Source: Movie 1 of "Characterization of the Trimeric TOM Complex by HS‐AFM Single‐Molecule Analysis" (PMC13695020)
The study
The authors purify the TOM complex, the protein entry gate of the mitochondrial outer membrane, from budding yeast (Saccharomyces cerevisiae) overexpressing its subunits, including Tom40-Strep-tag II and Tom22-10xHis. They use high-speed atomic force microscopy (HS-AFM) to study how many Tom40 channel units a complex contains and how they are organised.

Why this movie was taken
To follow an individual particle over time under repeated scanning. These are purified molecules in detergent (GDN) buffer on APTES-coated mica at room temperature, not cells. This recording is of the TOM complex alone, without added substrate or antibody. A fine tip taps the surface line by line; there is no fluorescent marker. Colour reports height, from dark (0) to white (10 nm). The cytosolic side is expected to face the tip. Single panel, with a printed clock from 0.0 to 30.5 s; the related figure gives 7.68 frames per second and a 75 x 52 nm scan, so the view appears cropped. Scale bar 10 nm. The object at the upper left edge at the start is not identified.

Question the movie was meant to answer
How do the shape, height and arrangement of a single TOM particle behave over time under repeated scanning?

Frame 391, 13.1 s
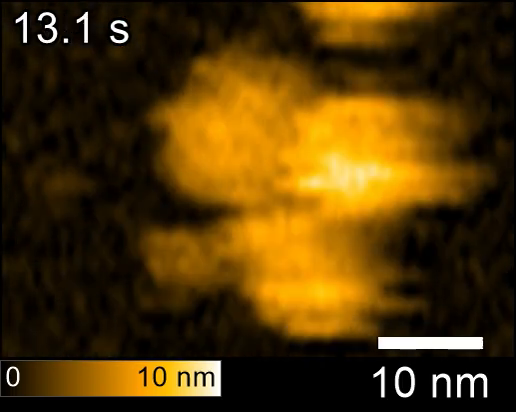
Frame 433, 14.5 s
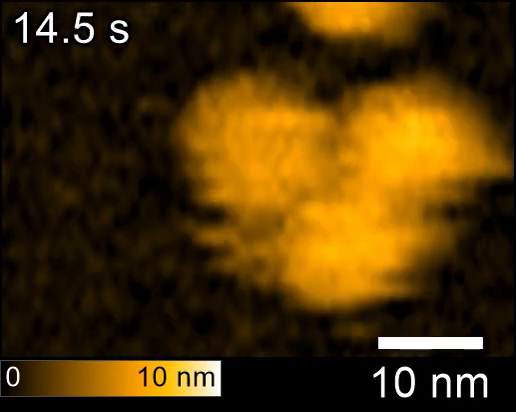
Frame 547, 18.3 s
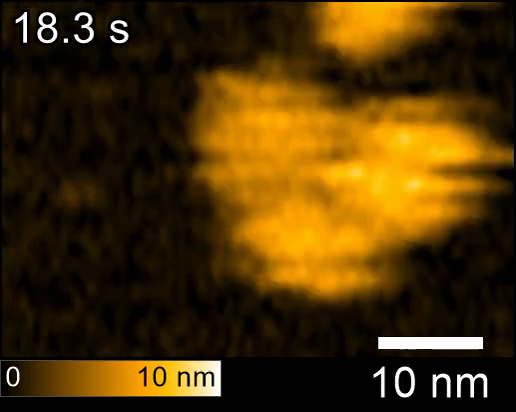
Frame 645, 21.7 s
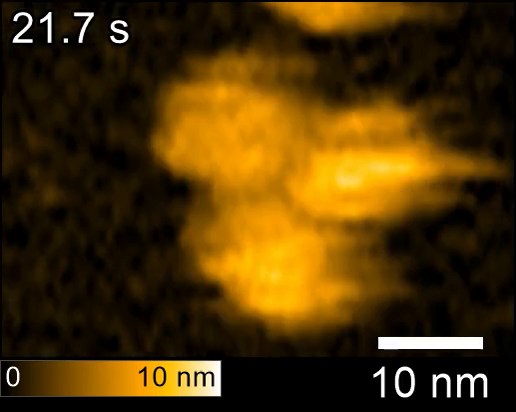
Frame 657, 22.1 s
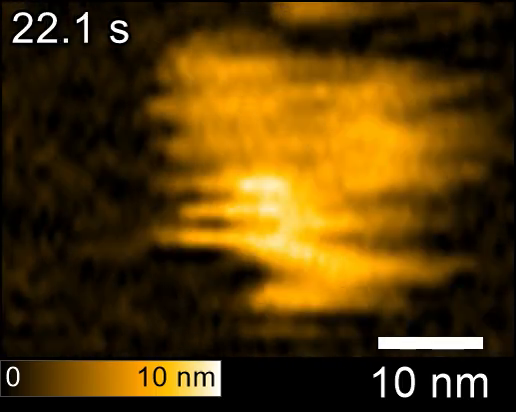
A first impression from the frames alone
Lobe spacing and size look too large for each lobe to be one Tom40 barrel in the known packing. When well separated, the three lobes sit about 11-13 nm apart, and each is about 10-13 nm wide. Tip broadening inflates outer width but should hardly change centre-to-centre distance. In published core dimers, neighbouring barrels linked by Tom22 and lipid sit only a few nanometres apart. So either the barrels have come apart and each carries its own detergent belt, or each lobe holds more than one barrel, perhaps a dimer-sized block. On the second reading, three lobes would not mean three channels. The closer twin high points early on (about 6-7 nm) could be two barrels within one block, or units before they spread. The lobe positions are seen; what a lobe contains is inference.

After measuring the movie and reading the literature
Gate particle opens into three widely spaced lobes
In one recorded yeast mitochondrial gate particle, three round lobes stand about 11 nm apart, wider than closely packed channels should appear, and their size fits one channel wrapped in detergent somewhat better than a pair of channels, although this was not proved.

Not tested first: the tip radius is unknown, neither tilted barrels nor atomic structures were simulated, lobes were not tracked by identity, and the paper's figures could not be opened. Position and size of the lobes are seen; their content and the cause of their spacing are inferred.

The TOM complex is thought to hold two or three Tom40 channels packed side by side. The first reader noticed that the lobes of Movie 1's particle seem too far apart for that packing. In this one particle the spacing is real: 46 of 70 scans from 12.9 to 22 s resolve three summits, with a median of 11.4 nm, and lobe centroids give 11.8 nm. A coarse simulation recovers true spacing within about 0.4 nm, and closely packed barrels are not resolved with any of three tips. This agrees with the paper's simulated trimer being round. Because lobes closer than 7 nm cannot be seen, the median is biased upward.

What a lobe holds is less certain. With a 3 nm tip one barrel with a detergent belt should look 12 nm wide with 764 nm3; the 12 measured lobes are 12-13 nm and 586-781 nm3. None reaches a simulated two-barrel volume, but with a very sharp tip the largest ones come close, and 3 of 12 are as elongated. Movie 1's unsplit start (about 1800 nm3) is too big for the compact trimer with that 3 nm tip, so no single tip fits all stages. Movie 2's 18 x 9.5 nm block is narrower than simulated dimers. I therefore favour one channel per lobe at about 65%.

The source already reads three lobes as three channels, describes scan-driven deformation and presumes that detergent covers the pieces. The worry that three lobes do not mean three channels is not upheld, nor fully removed. What is added is a measured spacing.

One loose end remains. The paper says the dissociated pair matches the cryo-EM core dimer. Movie 2's block fits. In two other particles the pair stays split: 19 of 27 sampled scans in Movie 1 (median 11.3 nm) and 14 of 16 in Movie 4 (7-14 nm). Movie 3 is mostly unsplit. Loosened contacts or outward tilt could each explain it. Simulating the core dimer flat and tilted with a calibrated tip, or imaging Tom22-Tom40 crosslinked particles, would decide.

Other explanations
1. Each lobe is a dimer-sized block (about 12%). For: the 1.5 nm tip case above, and 3 of 12 lobes as elongated as 1.39-1.44. Against: 0 of 12 lobes reach the simulated dimer volume of 851 nm3 (a check against 31), 9 of 12 are rounder; six Tom40 plus detergent fit badly with 530 kDa by gel filtration (human core dimer about 150 kDa).
2. Barrels touch at the base but tilt outward, so the tops splay (about 15%). For: the paper proposes tilt for unequal lobe heights. Against: centroids are as far apart as summits (11.8 nm) and footprint grows from about 370 to 425-500 nm2. Not simulated, so not excluded.
3. One lobe is a neighbour that joined (about 8%). For: drifting objects at the upper edge; footprint and volume rise from about 1800 to 2450 nm3 near 3 s. Against: lobes are near equal. The paper's population volume of 1988 nm3 is similar, but uses an ellipsoid formula, so the match is loose.
4. Tip broadening or streaks create the spacing: unlikely. Simulated bias is about 0.4 nm or less; compact particles stay single with the same method. A double tip was not tested directly.
SELECTION BIAS: below about 7 nm lobes cannot be resolved, so the 24 of 70 unresolved scans may include closer lobes and the 11.4 nm median is biased upward.

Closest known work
Nearest: PMC13695020 (source, opened): same three lobes, same reading of one channel each, same idea of detergent covering the pieces. Left as new: a measured lobe spacing and size for one particle, and the point that the remaining pair stays split.
PMC8041818 (opened): human core dimer about 100 x 115 A, barrels close together, and a modelled hexamer of two Tom40 trimers with direct contacts; intact packing.
PMC7522991 (opened by passages): human core dimer 125 x 120 x 90 A, about 150 kDa.
PMC9052162 (review, opened by passages): Tom22 bridges the pores; trimers proposed.
PMC11707698 (opened by passages): no barrel spacing found.
None of the passages read prints a barrel centre distance; 4.5-5 nm is my estimate from pore size and dimer width. Early electron microscopy and the earlier yeast HS-AFM paper were not opened.

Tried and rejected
Tip broadening as the cause of spacing (simulation). Smoothing as the cause (three widths). Twin points as two barrels within one block: split in only 1 of 4 scans, so not established either way. Dimer-sized lobes: made less likely, not excluded. Automatic peak lists for Movies 2-4 include the scale bar; ignored. Movie 2 frames 230 and 234 give the same lobe measurements within rounding and are counted once. A search for HS-AFM precedent of tip-driven spreading found nothing relevant.

